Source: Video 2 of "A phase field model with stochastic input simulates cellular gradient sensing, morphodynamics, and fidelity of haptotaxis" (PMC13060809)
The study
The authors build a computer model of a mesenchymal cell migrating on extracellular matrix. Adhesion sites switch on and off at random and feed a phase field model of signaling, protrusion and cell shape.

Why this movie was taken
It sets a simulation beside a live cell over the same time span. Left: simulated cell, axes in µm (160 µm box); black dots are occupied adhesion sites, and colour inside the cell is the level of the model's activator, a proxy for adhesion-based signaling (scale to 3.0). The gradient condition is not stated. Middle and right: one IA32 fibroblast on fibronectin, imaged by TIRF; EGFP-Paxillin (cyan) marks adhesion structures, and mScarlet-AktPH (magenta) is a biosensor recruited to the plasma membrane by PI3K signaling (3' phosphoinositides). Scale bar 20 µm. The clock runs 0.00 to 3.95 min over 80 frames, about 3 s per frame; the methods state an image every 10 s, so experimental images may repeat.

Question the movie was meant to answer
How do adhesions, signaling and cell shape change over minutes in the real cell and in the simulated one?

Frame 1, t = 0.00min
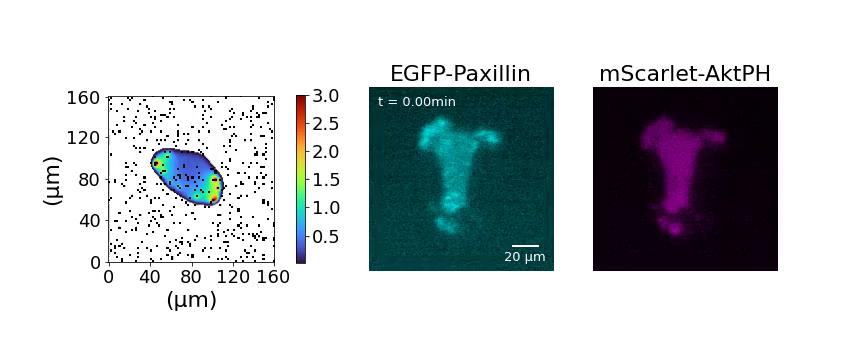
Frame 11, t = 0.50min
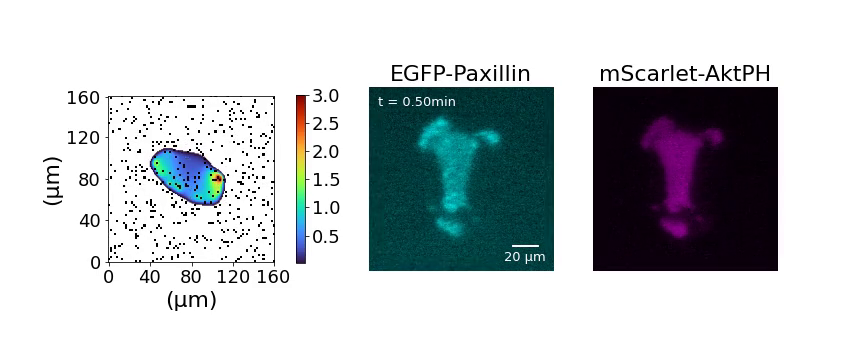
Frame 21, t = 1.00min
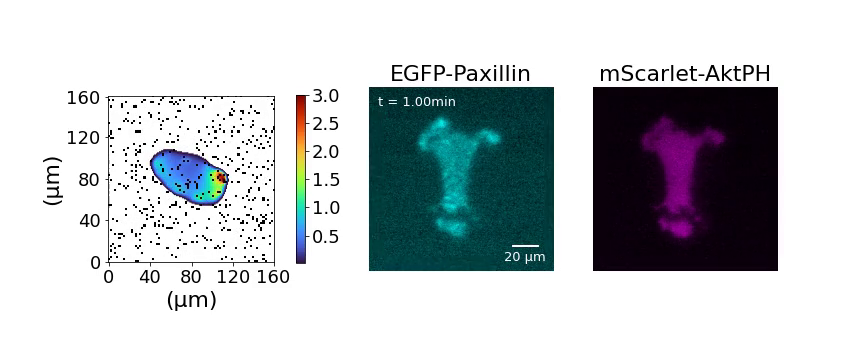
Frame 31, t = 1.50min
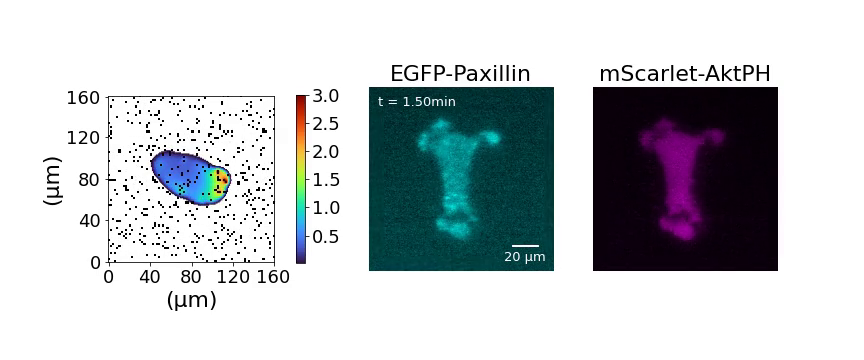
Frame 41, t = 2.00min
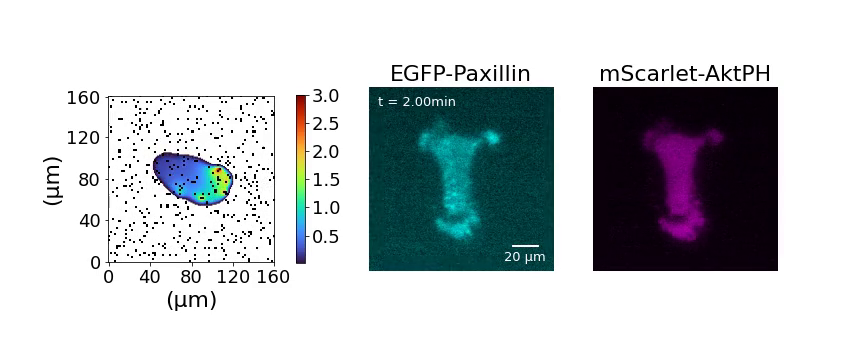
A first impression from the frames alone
Scattered contact specks foreshadow the side on which the front later spreads. Seen: from the first frames, faint isolated AktPH specks lie beside the patch, on one side of the gap. They become discrete contacts by about 0.5-0.9 min, join into an arm by about 1.35-1.9 min, and belong to the brightest, broadest part of the front by about 2.8 min. Much of the later contact therefore fills ground already marked by sparse signal. Inference: a thin lamella may already overhang this region and touch down at points before zippering onto fibronectin. The front's growth would then be partly downward settling rather than outward actin-driven advance, and early touchdown points could predict its direction. This differs from the model, where the edge is a two-dimensional outline pushed outward by activator.

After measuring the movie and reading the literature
A faint apron marks where one front spreads
In the one live fibroblast filmed, a faint glow was already present over most of the ground that one side of its front later covered, which may mean that early growth there was existing cell coming into close contact with the glass, though other faint areas of the same cell never filled in.

The test that would settle this, interference reflection or a membrane marker, does not exist for this movie. Everything below is one cell and one front.

Total internal reflection lights only the cell close to the glass. So a front can brighten by growing outward, or because cell already there comes closer.

The reader's specks are real. One fixed spot on the right strengthens about fivefold in AktPH and rises in paxillin, stands alone at frames 11-18, then joins the front. Around it, from frame 1, lies a dim apron: 2.5 times background in AktPH, also in paxillin. It is a plateau, unlike the smooth tail left of the patch or at the same site later beside a brighter edge, and it can just be seen in the printed figure.

The apron goes with later filling. At matched distance from the starting edge, early AktPH separates pixels that brighten (AUC 0.85-0.998), also within the right side alone (0.94-0.99). Pixels filling before frame 50 were 80-100% on apron; later ones 22% and 15%. On 4 of 8 eastward rows the faint edge clearly stays put while the bright edge crosses the apron; later both advance.

Several results limit this. Only 1 of 2 specks came true. Over the whole cell, 1 of 4 early faint patches filled, and that one by 64%; none of four late patches filled by more than 7%. Some unfilled patches may be optical tail, but haze is plainly not sufficient. Downward, faint and bright edges move together, as in ordinary protrusion. Elsewhere on the east side the faint edge drifts. Paxillin follows AktPH by a median 2.5 frames, which suits signal recruitment in an already attached sheet as well as approach to the glass.

The upper-left lamella, as it retracts, dims to a similar plateau: peeling, or remnants. That a raised sheet existed is therefore inferred, and whether settling or actin filled it is untested.

Timing is uncertain: frame noise suggests separate exposures, while Methods give 10 s.

The paper does not mention it in the passages read, Discussion included, and its model edge is planar. The nearest result opened is ventral adhesion waves that pull existing membrane into contact. What is left as new is modest: at one growing front, faint signal marked most of the early-covered area beforehand. It cautions against equating a TIRF edge with the outline of a 2D model.

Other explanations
1. Already attached, thin, PI3K-poor lamella that later recruits signal and then adhesions, for example a wave under existing membrane (about 25%). For: AktPH rises a median 2.5 frames before paxillin, though a deeper 561-nm field would also do this. Against: both channels are low together in the haze (about 0.15 of trunk AktPH; paxillin about 0.1 after local background); not decisive.
2. Membrane remnants or retraction fibres of an earlier protrusion, re-covered by the front (about 12%). For: haze remains after the upper left retracts. Against: one continuous plateau whose edge later moves out with the front. History before frame 1 unseen.
3. Optical halo, scatter, compression or debris (about 8%). Against: two channels, asymmetry, absence at the same site later beside a brighter edge, visible in printed Fig. 2A. For: tails exist near the trunk and may make up part of the unfilled patches.

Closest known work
Nearest opened: PMC3206032 (passages). Ventral F-actin waves are followed by integrin waves and bring membrane into close contact (TIRF with IRM), PI3K-dependent. Same: contact filling beneath existing membrane. Left as new: at a growing front, with faint signal marking beforehand the area of one side; shown in 1 cell, without IRM.
PMC4167701 (opened, passages): filopodial adhesions ahead of the edge mature after the lamellipodium reaches them. Same: point contacts ahead of the front; differs: no sheet-like haze or prediction.
PMC9455874 (opened, passages): protrusive-zipper model of neutrophil spreading with discrete adhesion sites. Same: zippering; differs: phagocytic model.
PMC8918985 (opened, passages): keratocytes visible in DIC yet not attached in IRM. Same: cell body above glass; differs: follower cells in sheets.
Seen in search, not opened: PMC7407199, PMC2535565, PMC7961864. Classic side views of lifting fibroblast lamellae are recalled, not found (search 23).

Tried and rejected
Halo. Repeated frames. Specks as general predictors (1 of 2). Haze as a sufficient predictor (1 of 4 early patches filled). Settling as the only mode (joint edge advance downward, dark-ground arrivals late). Within-left AUC could not be computed, as no left pixel filled. Local speed is higher over haze (0.36-0.45 against 0.20-0.23 px/frame) but arrival time covaries, so not used. Paxillin low-threshold edge failed on three rays.

